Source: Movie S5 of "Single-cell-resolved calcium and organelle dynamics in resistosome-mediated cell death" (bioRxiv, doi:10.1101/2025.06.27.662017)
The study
The authors use a copper-inducible system in Nicotiana benthamiana leaves to switch on a pathogen effector (AVRblb2), which is recognised by the immune receptor Rpi-blb2 and signals through the helper receptor NRC4. This pathway is known to trigger hypersensitive cell death. They film living leaf epidermal cells to see what happens inside them.

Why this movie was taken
To follow calcium in individual cells. The plants stably express the calcium sensor GCaMP6 and were agro-infiltrated with 35S::Rpi-blb2, copper-inducible CBS4::AVRblb2 and 35S::CUP2-p65; two days later copper was applied and leaf tissue was imaged by confocal microscopy. Left: GCaMP6 in pseudocolour (dark purple low, orange to yellow high; brighter when calcium rises). Right: bright field of the same area. The printed clock appears to be h:min:s and runs from 00:00:00 to 01:51:52; how its zero relates to copper application is not stated. Scale bar 20 µm.

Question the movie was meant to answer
Does the calcium signal change in individual cells after effector induction, when, where and for how long, and how does this relate in time to any change in cell appearance in bright field?

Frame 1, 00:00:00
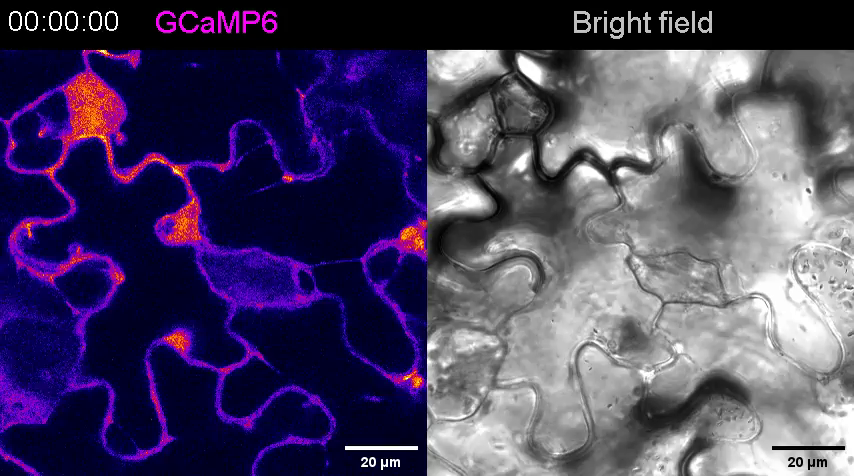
These are leaf epidermal pavement cells, interlocked like jigsaw pieces, each filled mostly by a central vacuole that presses the cytoplasm into a thin layer against the wall. GCaMP6 outlines that layer and the fine strands crossing the dark vacuoles. At rest, pumps in the plasma membrane and in the vacuolar and ER membranes keep cytosolic calcium very low, against much higher levels in the wall and vacuole.

The experiment tests what happens when copper switches on AVRblb2 and Rpi-blb2 detects it, activating NRC4. In other work, a constitutively active NRC4 forms a six-part resistosome with calcium-channel activity, and activated NRC oligomers gather at the plasma membrane (PMC11540030), so calcium entry is expected before death.

For now the cells look alive and organised: the cytoplasm is continuous along the walls, strands still span the vacuoles, and bright field shows no collapse. The strongest signals sit in compact pockets, probably nuclei or pooled cytoplasm, and in one small polygonal cell. One frame cannot separate raised calcium there from more sensor or thicker cytoplasm. The small central cell has a weaker, diffuse signal, perhaps because the optical section grazes its cortical cytoplasm. Since clock zero is not tied to copper application, this is a reference state, not necessarily a pre-induction one.

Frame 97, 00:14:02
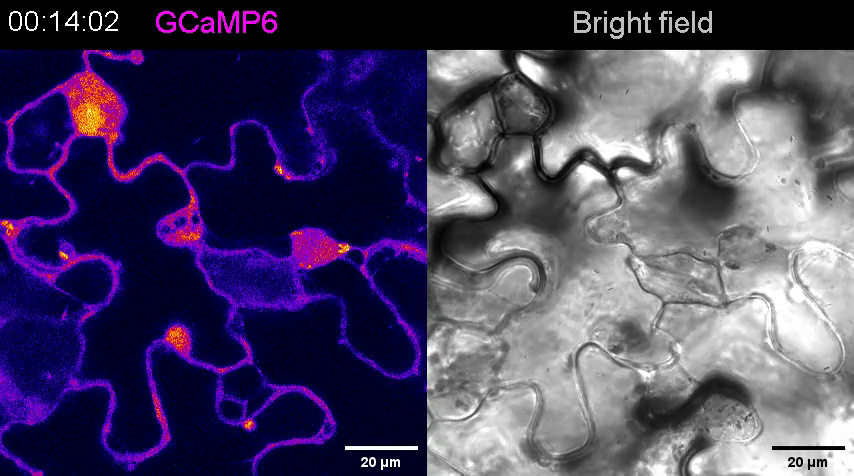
The epidermal cells are still alive and actively moving their contents, with no calcium rise spreading through any whole cell yet. In the large pavement cell beside the small central cell, a compact mass, probably the nucleus in its pocket of cytoplasm, travels roughly 25-30 µm to the central cell's edge. It briefly looks rounded with a dimmer core, and bright field shows a granular body arriving with it. In other plant cells, myosin motors on actin carry nuclei this way. Nuclei also relocate during immune responses, but this movement alone cannot be tied to the receptor.

The strands across the vacuoles also form and disappear, and the pocket left of the central cell shrinks, then returns with small dark holes, probably vacuolar. Such shifts change how much sensor lies in the optical section, so local brightening need not mean calcium entry. The small polygonal cell now has a brighter patch, possibly its nucleus or an early rise, but it needs to persist. Bright field shows no collapse.

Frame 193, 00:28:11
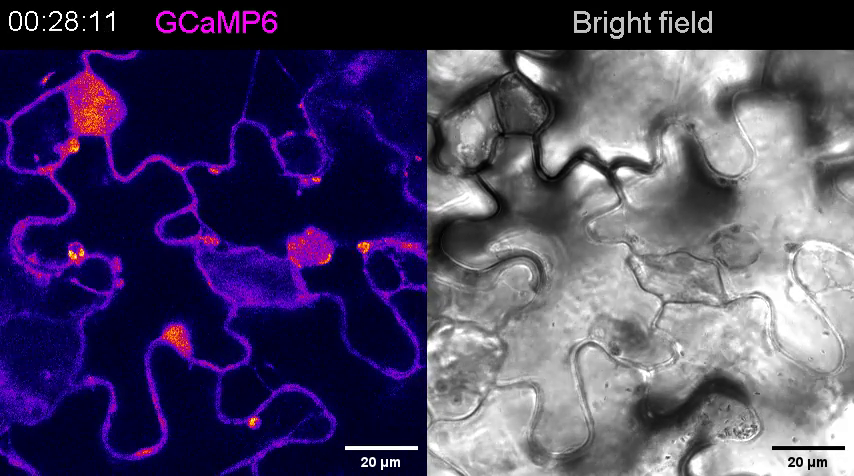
The cells are still in their pre-collapse state: cytoplasm keeps streaming, and no cell shows a sustained calcium rise. The brighter patch in the small polygonal cell fades back to a mottled, moderate signal, which weakens the early-rise reading and fits fluctuation or a shift in what the optical section captures.

The probable nucleus has stopped travelling and stays docked beside the small central cell, changing from an angular mass to a rounder body, also visible in bright field. Small, very bright bodies cling to its edge. Around 25 minutes one separates and moves about 6-8 µm away along a cytoplasmic bridge to the neighbouring lobe; the bridge then thins out behind it. Its displacement suggests a carried organelle or cytoplasmic clump, perhaps a plastid, rather than a local calcium burst.

The pocket left of the central cell empties within about two minutes, and strands keep remodelling, so vacuoles and probably the actin-myosin transport system still work. If resistosomes are already forming, they have not yet produced a detectable cell-wide response.

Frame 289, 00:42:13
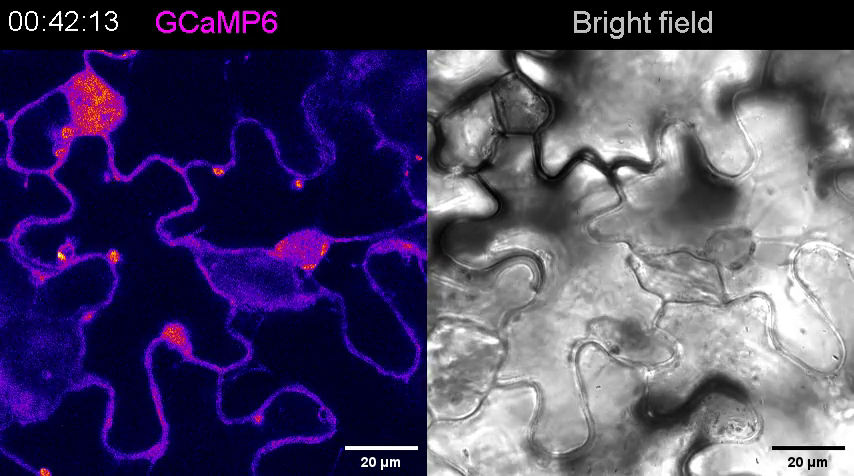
The epidermal cells are still intact and streaming at 42 minutes, with no sustained cell-wide calcium rise. The small polygonal cell keeps its mottled, moderate signal, and bright field shows no collapse.

The main change is around the docked probable nucleus. By about 33 minutes a cytoplasmic strand clearly links it to the lobe on its far side. It flattens from a round body into a spindle drawn out along that strand and the central cell's edge. The strand does not hold steady: it thins almost to nothing around 37 minutes, re-forms, breaks again near 41-42 minutes, and at the end a strand from the same pole runs past the lobe toward the cell's far side. Actin bundles within such strands can hold and pull nuclei, so tension is a plausible cause of the new shape, but these short-lived links would have to be renewed to keep it.

Small bright bodies still ring the nucleus. Others at distant lobes appear as bright crescents around dimmer cores, then shrink or vanish within minutes. This favours organelles wrapped in cytoplasm, perhaps plastids, passing through the optical section, although brief local calcium signals cannot be excluded.

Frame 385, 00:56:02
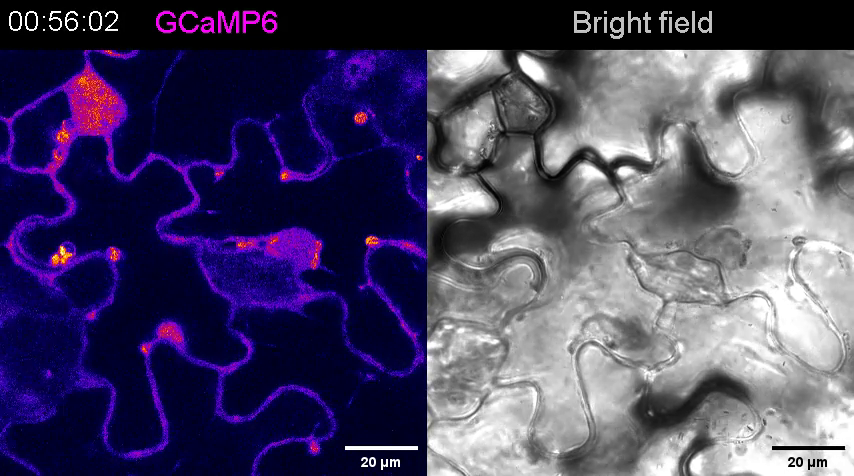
The cells remain alive and streaming at 56 minutes, and still none shows a sustained, cell-wide calcium rise. The small polygonal cell keeps its mottled signal, and bright field shows no collapse.

The one calcium-like event is brief: near 49 minutes the docked nucleus brightens throughout by about half for less than a minute, then returns. The same cell's left lobe and its neighbours do not follow, so this is either a short nuclear calcium flicker or the nucleus shifting through the optical section, not the start of a lasting response.

The strand from the probable nucleus to the far lobe breaks up, reforms and is gone by about 54 minutes. The nucleus turns angular, rounds up, then flattens again after the strand has gone, so that strand's tension cannot alone explain its shape; other cytoskeletal links or vacuole pressure may contribute.

By the end, small bright bodies lie along the cytoplasm leading away from the nucleus by the central cell's edge. Another appears at the far lobe's tip and coincides with a granule in bright field, strengthening the organelle reading. The bright cluster in the lobe at the left persists for several minutes, but stays confined. Whether such bodies also carry locally raised calcium is unresolved.

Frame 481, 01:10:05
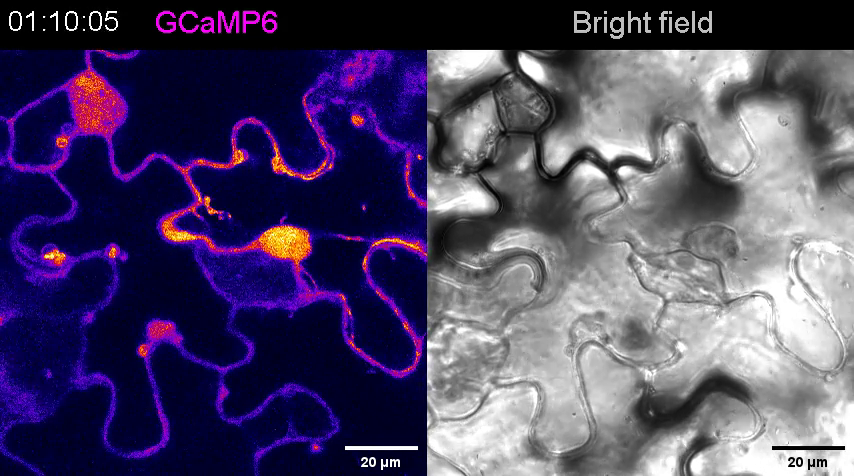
The large pavement cell containing the docked nucleus has begun a cell-wide calcium rise, the first in this movie. Its GCaMP6 signal is still low at about 1:05, clearly higher in the nucleus and nearby cytoplasm by 1:07:43, and strong at 1:10 in the nucleus, the cytoplasm lining its lobes and parts of its strands. The rise therefore builds over minutes, and the sampling shows no clear starting point.

The small central cell next door stays dim, and the polygonal cell and lower pavement cells barely change. A focus shift or general sensor increase would not pick out one cell, so the response is probably cell-autonomous. Calcium entry through NRC4 resistosomes is a plausible cause, but release from internal stores could contribute; GCaMP6 does not reveal the source. Nuclear brightening fits calcium passing through nuclear pores.

Before the rise, cytoplasm was still pooling and dispersing in the cell's left lobe. Bright field shows no collapse, so calcium rises before any obvious structural failure.

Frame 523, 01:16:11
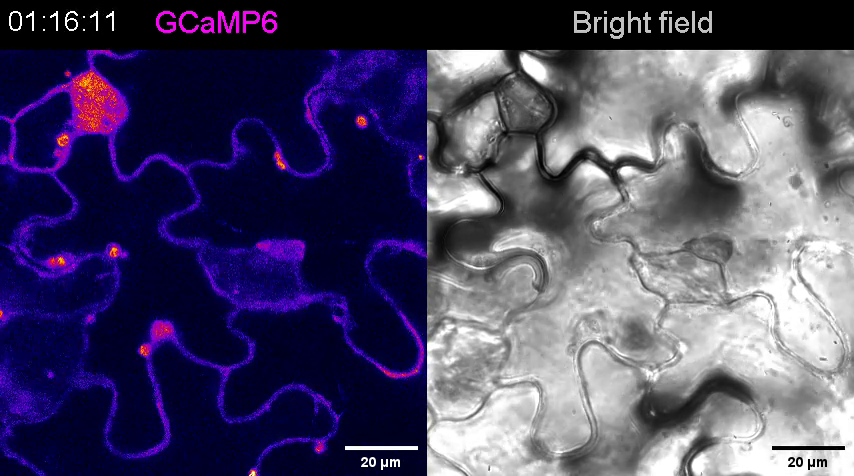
The responding pavement cell loses its high GCaMP6 signal, and the cells around it probably answer with a weaker calcium transient of their own. The nuclear rise is above half its height for only about 3 minutes, to about 1:11:15. By 1:12:20 the nucleus and left lobe have fallen below their level before the rise.

As they fade, the signal appears where this cell cannot supply it. The upper neighbour's walls beyond their shared border brighten around 1:12, some 35 µm away. The border between the central cell and the lower neighbour peaks near 1:12:40, and borders shared with the lower and right neighbours dim by 1:12, then brighten again near 1:13:15. Most are dim by 1:16, the right lobe's outer border a few minutes later; the left neighbour's walls do not change. Adjacent cytoplasm cannot always be separated, but at least the upper neighbour probably responds. In other tissue, calcium waves spread across the neighbours of a laser-killed cell (Arabidopsis roots, PMC12187931); a released signal or lost turgor could act here.

Meanwhile the responder's strands break into beads and largely disappear, and in bright field its nucleus becomes darker, flatter and more angular, suggesting condensation. This argues against simple recovery by calcium pumps. Sensor loss, or quenching by acid from a leaking vacuole, could also lower GCaMP6, and one wavelength cannot separate them. The cell is probably dying.

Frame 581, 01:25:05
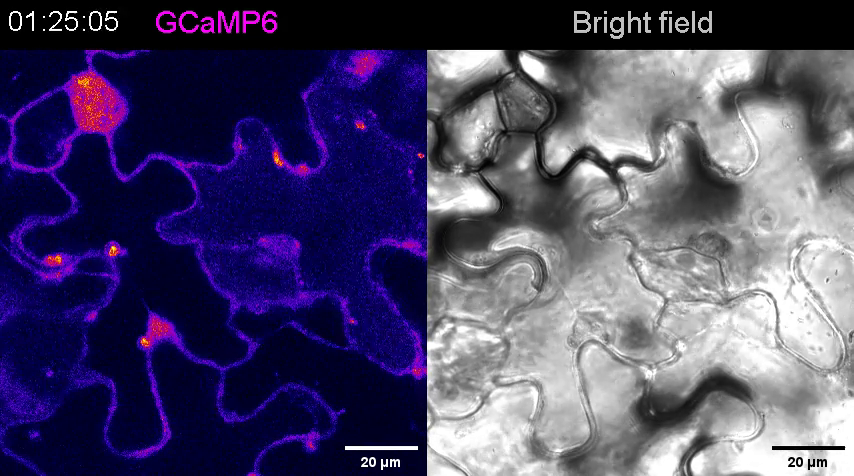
The responding pavement cell now appears to lose its vacuole as a separate compartment. Its lumen excludes GCaMP6 until about 1:22, hazes slightly by 1:23:28, and by 1:25:05 holds diffuse sensor throughout, out into the lobes. The vacuolar membrane has therefore probably ruptured, mixing cytosol and vacuolar sap roughly 15 minutes after the calcium peak. This is sensor redistribution, not evidence of a second cytosolic calcium rise.

In bright field the nucleus changes from flat and angular to rounder and paler, and a granule held in place for minutes has shifted or gone, as expected if the cell's interior has come loose. The walls hold their shape. A focus shift is unlikely, because the haze stops at this cell's walls while the lower neighbour's vacuole stays dark and it still forms a strand.

The earlier fall in GCaMP6 thus preceded bulk vacuole rupture, although a smaller acid leak remains possible, and the sensor still inside argues against its complete loss through the plasma membrane. The polygonal cell stays bright without a clear transient.

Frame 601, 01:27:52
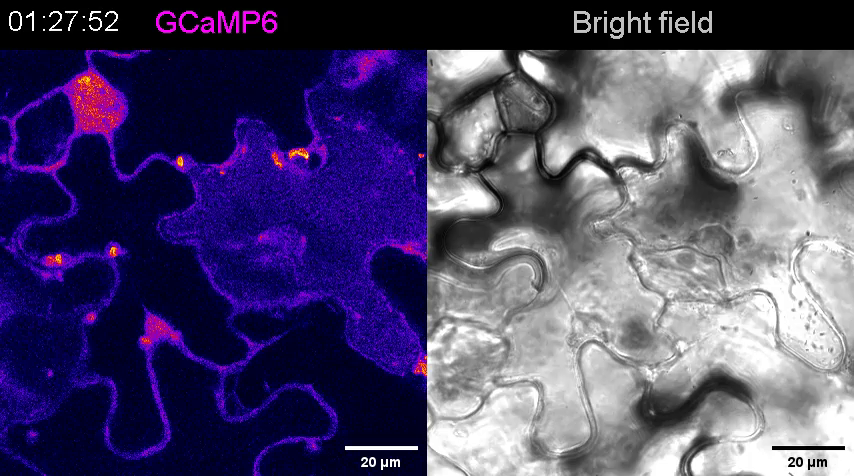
The responding pavement cell finishes mixing its cytosol with its vacuolar sap and begins to shrink. Diffuse GCaMP6 that was uneven at 1:25:05, with a darker zone around the nucleus and left side, strengthens and evens out by about 1:26:20, then changes little. Almost at once, an inner sensor-bearing boundary comes away from the wall: it separates in the left lobe from about 1:26:30 and is emerging in the upper lobe by 1:27:52. The protoplast is therefore probably losing turgor and retreating as soon as the vacuole has gone.

In bright field, many separate granules appear in the cell's right lobe, probably organelles and cytoplasmic debris set loose as the vacuolar membrane breaks down. The nucleus remains as a faint body, and the shrinking outline still retains the sensor, so any plasma-membrane leak is not large enough to empty it.

The small central cell's upper border is harder to trace through the haze, but bright field keeps its wall and an unchanged oval body, probably its nucleus. It shows no collapse and may simply overlap the dying cell. The lower neighbours keep dark vacuoles and strands.

Very bright crescents gather around dim cores in the upper neighbour's lobe beside the dying cell, with granules there in bright field. These are probably organelles such as plastids carried in with cytoplasm by a living neighbour, though locally raised calcium remains possible.

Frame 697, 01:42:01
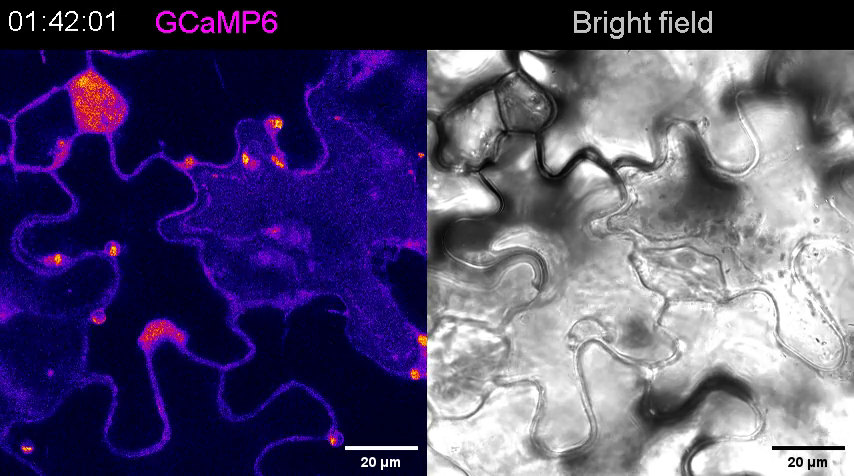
The dead or dying pavement cell's protoplast keeps shrinking away from its wall. In the upper lobe the inner boundary draws back quickly, to about 6 µm from the wall by about 1:32-1:34, and then nearly stops. In the left lobe it continues slowly: at the tip the gap widens from about 4 µm at 1:28 to about 7 µm at 1:42, and along the lobe's side from about 1 to 3 µm. The outer line is probably the living neighbour's cytoplasm across the wall. Loss of turgor through leaky membranes would explain this retreat, a common feature of hypersensitive death. The remaining haze stays within the cell without a second surge, so the plasma membrane still retains much of the sensor. In bright field, the nucleus crumples among scattered granules, though a faint sensor-rich body remains there.

The upper neighbour carries its bright crescent and dim core from the shared border to near the emptied lobe's tip, showing that its transport still works. The lower neighbour keeps a dark vacuole and changing strands; its probable nucleus spreads into a brighter cap over a wall lobe, perhaps from repositioning. The polygonal cell brightens modestly, without a distinct transient or collapse.

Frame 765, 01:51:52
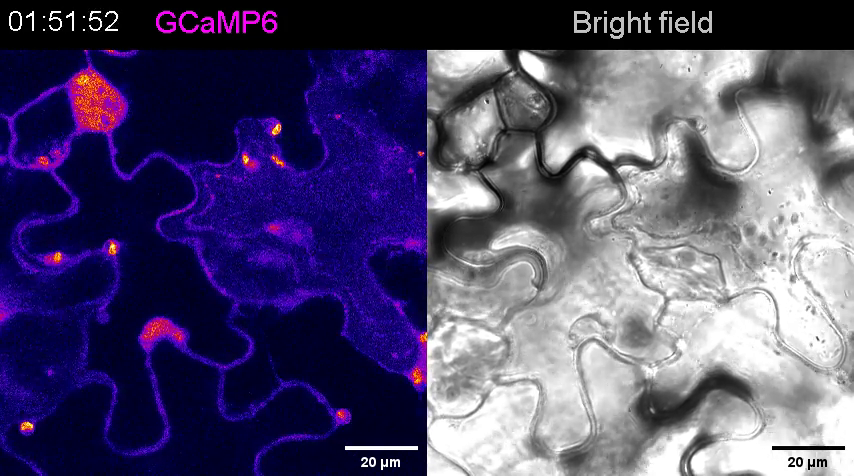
The dead or dying pavement cell does not recover, and its protoplast is still slowly shrinking: nothing in it streams, no second calcium rise follows, and no strands or sensor-free vacuole re-form. The upper lobe's inner boundary has nearly stopped, but along the side of the left lobe the gap widens from about 3 µm at 1:42 to over 4 µm near 1:50. A continuing, one-way retreat fits irreversible loss of turgor. Diffuse GCaMP6 and the faint nuclear remnant both persist, so the leaky cell still holds sensor nearly half an hour after vacuole rupture. Loose granules in bright field change slightly, probably by drift or focus.

The neighbours remain alive. A body leaves the upper-left shared border, the upper neighbour's crescent reshapes around its dim core, and organelle-like bodies shift beside the polygonal cell, while strands come and go around dark vacuoles. The polygonal cell stays bright without collapse.

Within this field, only one cell shows the whole sequence of a strong calcium transient, vacuole rupture and shrinkage. Its neighbours' weaker transient was followed by neither, so a brief calcium rise alone does not commit a cell to death on this timescale. The order fits calcium acting upstream of death in the responder, but does not prove it. The small central cell shows no collapse in bright field.

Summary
Rpi-blb2 detects copper-induced AVRblb2 and activates NRC4. In other work, a constitutively active NRC4 forms a resistosome with calcium-channel activity (PMC11540030). Pumps normally keep cytosolic calcium low, so channel opening could raise it quickly.

For about 65 minutes, the pavement cells stream, remodel vacuolar strands and show no sustained, cell-wide calcium rise. In one large cell, the probable nucleus travels to the small central cell's border by 14 minutes and stays there. Between about 1:05 and 1:07:43, GCaMP6 rises in this cell's nucleus and cytoplasm, and it peaks near 1:10. By 1:12:20 it has fallen below its starting level, the strands bead, and the nucleus darkens and flattens. As it fades, borders of the upper, right and lower neighbours brighten at about 1:12-1:13 and recover, probably a weaker secondary transient.

From about 1:23 to 1:26, sensor floods the responder's lumen, so the vacuole has probably ruptured. Granules come loose, and from about 1:26:30 the protoplast draws back from parts of its wall, still slowly shrinking at the end. Several neighbours keep dark vacuoles and moving cytoplasm.

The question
The movie answers this partly. In one cell, calcium rises in the nucleus and cytoplasm after 1:05, peaks near 1:10 and is down by about 1:12; the nuclear signal stays above half-height for about 3 minutes. In bright field, the nucleus changes by 1:16 and granules scatter by 1:27:52, about 18 minutes after the peak, so calcium rises before visible collapse. The lumenal haze is redistributed sensor, not a second transient. Neighbours probably respond about 2-3 minutes later, weakly and without collapse.

Still open are the delay after copper, the calcium source, causation, the true end of the rise (GCaMP6 dims in acid), exactly which neighbours respond where borders are shared, and why the polygonal cell is bright. No control is shown.

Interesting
1. The nucleus relocates and gathers small, probably organellar bodies nearly an hour before the calcium rise. This could be an early immune response or ordinary streaming. Confidence in the movement is high, in the link low. Test: track nuclei and plastids with markers, with and without effector or NRC4, and with actin inhibitors.

2. The vacuolar membrane seems to fail before the plasma membrane loses its hold on protein: the cell retains sensor nearly half an hour after mixing, even while it shrinks. GCaMP6 falls before this, so a small acid leak may come first. Confidence is moderate. Test: combine a tonoplast marker, a cytosolic pH sensor and propidium iodide.

3. Neighbours brighten just as the responder's calcium signal collapses, including walls that do not touch it, yet they survive the next 40 minutes. A signal or turgor change from the dying cell could trigger this, as calcium waves follow laser killing of single root cells (PMC12187931). Confidence is high that the signal reaches beyond the responder, moderate for each neighbour, low for its cause. Test: express the sensor in alternating cells, tag the effector and NRC4 to see which cells carry them, and block glutamate-receptor-like or mechanosensitive channels.

